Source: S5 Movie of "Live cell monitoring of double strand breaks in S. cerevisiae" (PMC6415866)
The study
The authors use fluorescently tagged repair and checkpoint proteins in living budding yeast to follow where DNA double-strand breaks (DSBs) are in the nucleus, and test whether the recombination protein Rad52 or microtubules organise several breaks in one cell.

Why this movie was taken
It is one of a set following breaks over several minutes in cells with normal Rad52 (strain VE290). Galactose-induced HO endonuclease cuts three sites, each on a different chromosome; filming is 3 h after induction. Ddc2-GFP (green) is a checkpoint protein, the yeast homolog of ATRIP, that binds near broken DNA; a bright spot marks one break or several close together. Single panel, spinning disk confocal; z-stacks had 0.5 µm spacing, and the paper says they were maximum-projected for presentation. The printed clock (read as min:s) runs from 00:00 to 06:30 over 40 frames, so about 10 s per frame. Scale bar 5 µm. The caption does not say which GFP version was used (standard or monomeric).

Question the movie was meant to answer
How do the number and position of Ddc2-GFP spots in a cell behave over several minutes?

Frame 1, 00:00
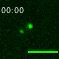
Three hours after HO induction, this budding yeast cell is holding its broken chromosomes at two separate places marked by Ddc2-GFP. HO can cut three chromosomes here. From other work, nucleases then resect the 5′ strands at each break, RPA coats the exposed single-stranded DNA, and Ddc2 binds RPA and brings in the kinase Mec1 (yeast ATR). Many Ddc2 molecules load along long resected tracts, so a break shows up as a focus, and Mec1 signalling normally arrests such cells before anaphase. Rad52, normal in this strain, also binds these tracts, replacing RPA with Rad51, and is a candidate for holding breaks together.

One focus is clearly brighter than the other, and they lie about 1.7 µm apart in projection, a distance that fits within one yeast nucleus, though no nuclear envelope or cell outline is marked. With three cut sites expected, the stronger focus may hold two breaks, but longer resection at one break could also brighten it, and the third site could be uncut or too dim to see. Projection also hides separation in depth. The coming minutes test whether these foci stay apart, merge or split as the damaged chromatin moves.

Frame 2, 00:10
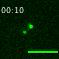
The weaker Ddc2-marked break has moved about 0.5 µm in ten seconds, while the stronger focus has shifted only about 0.1 µm, so their projected separation falls from roughly 1.7 to 1.4 µm. Because the two moved so unequally, simple drift of the cell or nucleus cannot explain the change. Instead, the damaged chromatin is probably jostling within the nucleus, although nuclear rotation or movement in depth could contribute.

Steps of this size are plausible for yeast chromatin: in other studies, loci can jump about half a micrometre in seconds, and breaks become more mobile through Mec1 and Rad51-dependent changes. The brighter focus may be more constrained, perhaps by a tether or by holding more than one break, but one step cannot show that. Both foci remain separate and their brightness ranking is unchanged, so there is no sign yet of merging, and this single approach need not be directed.

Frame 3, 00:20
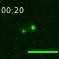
The two Ddc2-marked breaks have moved apart again, so the earlier approach was not a sustained step toward merging. Their projected separation is back to about 1.7 µm, with the foci moving in roughly opposite directions. This fits undirected chromatin motion, probably with each break wandering within limits set by its chromosome's attachments.

This time the brighter focus moved farther, about 0.4 µm against 0.25 µm for the weaker one. That weakens my earlier suggestion that it is more constrained. The line joining the breaks has also turned by about 20°, so rotation of the nucleus probably contributes. A rigid rotation that also tilts the pair in depth could change the projected distance without either break moving through the chromatin.

Ddc2 remains concentrated at the same two places, in the same brightness order. Resected DNA therefore appears to keep its checkpoint complex as it moves, with no clear split or third focus.

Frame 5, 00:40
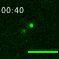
The two Ddc2-marked breaks keep wandering without joining. They first draw in from about 1.65 to 1.4 µm, mainly because the weaker focus shifts about 0.3 µm. In the next ten seconds both foci move about 0.3 µm toward opposite sides, the weaker one returning to where it was at 00:20, and their separation rebounds to about 1.5 µm. The line between them turns by roughly 20° in that step. Opposite, equal movements are what nuclear rotation would produce, but the widening needs tilt in depth or local chromatin motion as well; without a nuclear landmark these cannot be separated. Neither break is consistently the more mobile.

The weaker focus is now dimmer by about a third and more diffuse, while the brighter one loses only about a tenth, so general bleaching is an unlikely cause. Ddc2 could be leaving, or the tract spreading, but movement in depth between the 0.5 µm optical sections, or noise in so faint a signal, explains a change within seconds more simply. If it brightens again, the Ddc2 was probably never lost.

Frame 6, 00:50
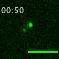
The two Ddc2-marked breaks have drawn closer than at any time so far but remain separate, at about 1.25 µm in projection against 1.5 µm ten seconds ago. Both contribute, the brighter focus shifting about 0.2 µm and the weaker one 0.2 to 0.3 µm, largely toward each other. The pair had come to about 1.4 µm at 00:10 and at 00:30 and moved apart each time, so a single approach still fits confined, undirected chromatin motion at least as well as a pull bringing the breaks together. The line between them barely turns, so nuclear rotation in the image plane contributes little this time, although tilting in depth could also shorten the projected distance.

The weaker focus has become compact again, though it is still dim. That argues against its resected tract having spread and favours noise or a brief shift in depth, but without a clear recovery in brightness, some loss of Ddc2 is not excluded. The brighter focus looks slightly elongated, which could reflect motion during acquisition of the stack or two breaks lying close together; it has not visibly split.

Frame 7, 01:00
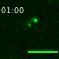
The two Ddc2-marked breaks have been carried together as a unit: both foci shift about 1.15 µm in the same direction in ten seconds, several times farther than in earlier intervals. Their separation stays near 1.25 µm and the line between them barely turns. Independent chromatin motion would not be expected to move two breaks so equally, so the whole nucleus probably moved, or the cell itself or the stage shifted; with no cell outline these cannot be told apart.

If the nucleus moved, cytoplasmic microtubules are a plausible cause. In other studies of yeast arrested before anaphase, dynein pulls on them and moves the spindle back and forth through the bud neck (PMC6080947), and in cells with an unrepaired HO break the spindle poles roam by about a micrometre relative to the neck (PMC12325611). Such a pull would relocate the breaks without changing their arrangement inside the nucleus.

Ddc2 stays at both sites in the same brightness order. The weaker focus remains dim and slightly drawn out, with no clear recovery, and the breaks have not merged.

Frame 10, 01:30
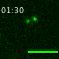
The weaker Ddc2-marked break swings partway around the brighter one without joining it. It travels about 0.7 µm while the brighter focus moves only about 0.2 µm. The line between them turns by roughly 25° in the first 20 seconds, then nearly stops, and their projected separation falls only from about 1.3 to 1.2 µm. Turning at near-constant distance fits rotation of the nucleus, perhaps combined with a small shift, but local movement of one chromatin region along an arc could look the same.

The weaker focus stays faint through most of this interval, then brightens clearly as the stronger one dims slightly. Recovery within ten seconds makes the earlier idea of Ddc2 loss less likely and favours the pair shifting in depth, though rapid Ddc2 exchange cannot be ruled out.

The two breaks have not returned from their joint jump at 01:00, so a back-and-forth nuclear swing remains unproven.

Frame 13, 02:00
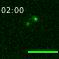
The weaker Ddc2-marked break moves away again from the stronger one, reversing the slow approach that had brought them to about 1.2 µm. Their projected separation rises in small steps to about 1.5 µm, still within the range seen since the start, so the breaks are probably wandering within limits rather than pairing.

The weaker focus shifts about 0.4 µm, mostly in the last 20 seconds, while the brighter one stays within about 0.1 µm. The line between them turns by roughly 15°. In-plane nuclear rotation alone would not lengthen it, so local chromatin motion or tilting in depth must contribute. Since 01:00 the weaker break has been the more mobile, unlike earlier; a tether on the brighter one is again possible but unproven.

The weaker focus alternates: dim at 01:40, stronger and broader at 01:50, dim again at 02:00. Such flicker fits depth or noise better than steady Ddc2 loss. The stronger focus is by now about a third dimmer than in the first minute; gradual bleaching is the simplest reason, though some Ddc2 loss would look the same. No third focus appears.

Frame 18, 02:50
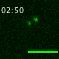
The two Ddc2-marked breaks keep wandering within the same narrow range. Their projected separation falls unevenly from about 1.5 to 1.3 µm, with a brief rebound at 02:30. The line between them turns by 10 to 15° and then swings back in one ten-second step near 02:40, as both foci shift. This reversal suggests slight rocking of the nucleus on top of local chromatin motion, rather than steady rotation or a pull toward pairing.

The brighter focus stays strong until 02:30, then dims and becomes irregular, with a fainter shoulder about 0.3 µm from its peak by 02:50. Two breaks sharing this focus could be starting to separate, which would fit its greater Ddc2 signal. However, the gap is near the resolution limit and the weaker focus has an angular outline too, so noise or image compression may explain it. The dimming could be movement in depth, bleaching or Ddc2 loss; a split would need to persist and widen.

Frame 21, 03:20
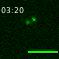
The stronger Ddc2 focus has not divided. The shoulder seen at 02:50 is gone ten seconds later, when the focus is again a single peak and somewhat brighter, and the slight irregularity at 03:20 shows no separate peak that widens away. The suggested split is therefore best dropped, although two breaks could still lie unresolved within this focus. The recovery is only partial, so noise or movement in depth probably caused the dip at 02:50 on top of a slow fade.

The two breaks first drift apart, from about 1.25 to nearly 1.5 µm by 03:10, then draw in to about 1.1 µm in ten seconds as each shifts roughly 0.2 µm. This is the closest they have come, but because it follows a move apart, confined wandering or tilting of the pair in depth explains it better than a steady pull. The weaker focus is broader at 03:20, and faint signal lies between the two, probably overlapping blur; it does not show that the breaks are joined.

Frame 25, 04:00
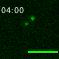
The two Ddc2-marked breaks abandon the close approach seen at 03:20 and then turn around each other. Within ten seconds their projected separation jumps from about 1.1 to 1.3 µm. It peaks near 1.5 µm at 03:40 and eases back to about 1.4 µm, so the approach was no more lasting than earlier ones.

From 03:30 the line between the breaks turns about 25° in one direction over 30 seconds, as the foci shift by similar amounts, 0.3 to 0.4 µm, roughly to opposite sides. This fits the nucleus rotating, carrying both breaks, better than one break sliding past a fixed partner. The turn is more sustained than the rocking around 02:40. Microtubule pulling on the spindle pole could drive it, but this movie does not show microtubules. The changing distance still requires tilt or local chromatin motion.

Beneath this turning, the pair as a whole has begun to creep: since about 02:40 its midpoint has moved roughly 0.5 µm, partly back toward where it lay before the jump at 01:00. The nucleus could be drifting back, or the cell or stage moving slowly.

The stronger focus is dimmer and broader at 04:00, but one such frame has recovered before. Neither focus shows a persistent split.

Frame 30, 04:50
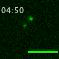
The two Ddc2-marked breaks drift apart without escaping each other, and the nuclear turn suggested at 04:00 does not continue steadily. Their projected separation rises from about 1.4 to 1.6 µm by 04:20, drops to about 1.4 µm at 04:30, then widens again to 1.5 µm. The dip is uncertain because the weaker focus nearly fades in that frame. The widest spacing matches that at the start, so the breaks still appear to share a limited space, with nothing holding them at a fixed distance.

The line between them shifts by almost 10° early on, wavers, then swings back by roughly 15° in the last ten seconds. In that step the stronger focus moves about 0.4 µm while the weaker one moves only about 0.1 µm, so local chromatin motion, or rotation combined with a nuclear shift, fits better than simple rotation. A tether holding only the brighter break also becomes less likely. The midpoint of the pair keeps creeping back, having covered about two-fifths of the 01:00 jump.

The stronger focus is compact again, arguing against lasting Ddc2 loss or a split at 04:00. The weaker one partly recovers after 04:30, consistent with depth changes or noise.

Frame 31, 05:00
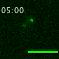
The stronger Ddc2-marked break shifts about 0.25 µm, and the line to its partner turns back by roughly 10 to 15°. The weaker focus has become so diffuse and faint that its centre cannot be placed well, so the separation could be anything from about 1.25 to 1.5 µm and its own movement is uncertain. A small nuclear rotation, a shift of the whole nucleus or local chromatin motion could each produce this. The stronger break has now moved clearly in two successive intervals, which does not suit a tight tether on it.

Both foci dim together, each by about a third within ten seconds. Shared dimming is more likely to come from the nucleus moving in depth, or from a poorer image, than from Ddc2 leaving two separate breaks at once. Gradual bleaching may add to it. Because the weaker focus has faded and returned before, this frame does not show that its break was repaired or lost its checkpoint complex.

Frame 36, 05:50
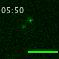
The weaker break still carries Ddc2: its focus, almost lost at 05:00, sharpens within ten seconds and is clear again at 05:20 and 05:40, then softer at 05:50. This supports the earlier reading that its fading was depth or noise, not repair or checkpoint release, although rapid Ddc2 exchange remains possible. The stronger focus also flickers, brightest at 05:10 and 05:40. Because both regain signal after dimming, bleaching cannot explain those dips.

The two breaks stay apart in the same restricted space. Their projected separation is about 1.4 µm at 05:10, rises to roughly 1.6 µm by 05:20 as the weaker focus steps away by 0.3 µm, then eases back to 1.5 µm. After 05:20 each moves no more than about 0.15 µm per step. The line between them tilts back and forth by 5 to 10°, so there is no sustained nuclear rotation, and confined chromatin wandering remains the best explanation for the relative motion. The pair as a whole has also crept another 0.3 µm, bringing its midpoint about two-thirds of the way back from the 01:00 jump; slow nuclear drift would do this, but so would drift of the cell.

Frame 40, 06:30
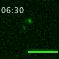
The two Ddc2-marked breaks end the movie as they began, at two separate sites. Over these 40 seconds their projected separation wavers between about 1.4 and 1.6 µm and finishes near 1.5 µm, while the line between them tilts back and forth by 5 to 10°, so neither pairing nor sustained nuclear rotation is under way. The weaker focus is broad at 06:00 and 06:10, then becomes small and faint. Its earlier recoveries make depth or noise a likely part of this, but both foci have also lost about half of their signal since the first minute. Gradual bleaching would explain that shared decline most simply, although slow Ddc2 loss cannot be excluded.

Across six and a half minutes the separation has ranged from about 1.1 to 1.65 µm, with no lasting merger, split or third focus. Broken chromatin thus appears mobile but confined, probably by chromosome attachments and the nucleus itself; in other work, a single Ddc2-marked HO break moved within a radius of about 1 µm relative to the spindle pole (PMC12325611). Persistent Ddc2 suggests that neither break finished repair. If all three sites were cut, two probably share a focus, but neither that nor Rad52's role can be settled from this cell alone.

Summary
HO endonuclease can cut three chromosomes in this yeast cell. From other work, the break ends are resected, RPA coats the exposed single strands, and Ddc2 binds RPA and brings Mec1 to signal arrest. Ddc2-GFP marks two sites throughout, one brighter than the other. From 00:00 to 00:50 the broken chromatin wanders, its projected separation varying between about 1.25 and 1.65 µm. At 01:00 both sites move together by about 1.15 µm, so the nucleus, cell or stage probably shifted. The breaks then keep wandering, coming closest at about 1.1 µm (03:20) and reaching about 1.6 µm again at 04:20. The line between them turns about 25° between 03:30 and 04:00, probably through nuclear rotation, then wavers. From about 02:40 to the end the pair also creeps together by nearly 1 µm, largely undoing the jump. The weaker focus fades and returns several times, notably at 05:00 to 05:20, which fits depth changes or noise better than repair. At 06:30 both foci persist about 1.5 µm apart, each with roughly half its starting signal, probably through bleaching. Persistent Ddc2 suggests neither site finished repair.

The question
The movie answers it partly. In this cell the number of Ddc2 foci stays at two: 00:00, 02:00, 04:50 and 06:30 show the same pair, the weaker one faint at 06:30. The shoulder at 02:50 did not persist as a split, and the approach at 03:20 did not become a merger. Position changes within limits, with projected separation between about 1.1 and 1.65 µm, plus one joint shift at 01:00 and a slow joint drift back. Two foci for three expected cuts fits two breaks sharing one focus, but the third site could be uncut or too faint. One projected cell cannot show what is typical: companion movies of the same strain include cells with a single main focus (S6, S7) and one with additional smaller foci (S10). Nor can it test Rad52's role, or exclude clustering promoted by a GFP that dimerises.

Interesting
1. Both breaks jump together at 01:00, and by 06:30 their midpoint has crept about three-quarters of the way back along the same path. Microtubules may be moving the nucleus: dynein moves spindles through the bud neck in other arrested yeast (PMC6080947). Confidence is low, since the cell or stage could have moved; in the S4 companion movie, where the cell is visible, cell and foci drift slowly together. Imaging a nuclear envelope or spindle pole marker with a cell outline, with and without nocodazole or dynein, would test this.

2. One focus is usually much the brighter. It may hold two breaks, or one break with longer resection. In other work Rad52 foci from two breaks had about twice the volume of those from one (PMC7924958). The difference here is clear, the cause uncertain. Differently labelled operator arrays beside each cut site, and focus intensities in single-cut strains, would separate these.

3. The weaker break stays on the same side of the stronger one, and the line between them differs by only about 20° between start and end. Attachment of centromeres to the spindle pole may preserve nuclear orientation. Confidence is low, because six minutes may be too short for rearrangement. Longer three-dimensional tracking relative to the spindle pole, before and after detaching centromeres, would test it.

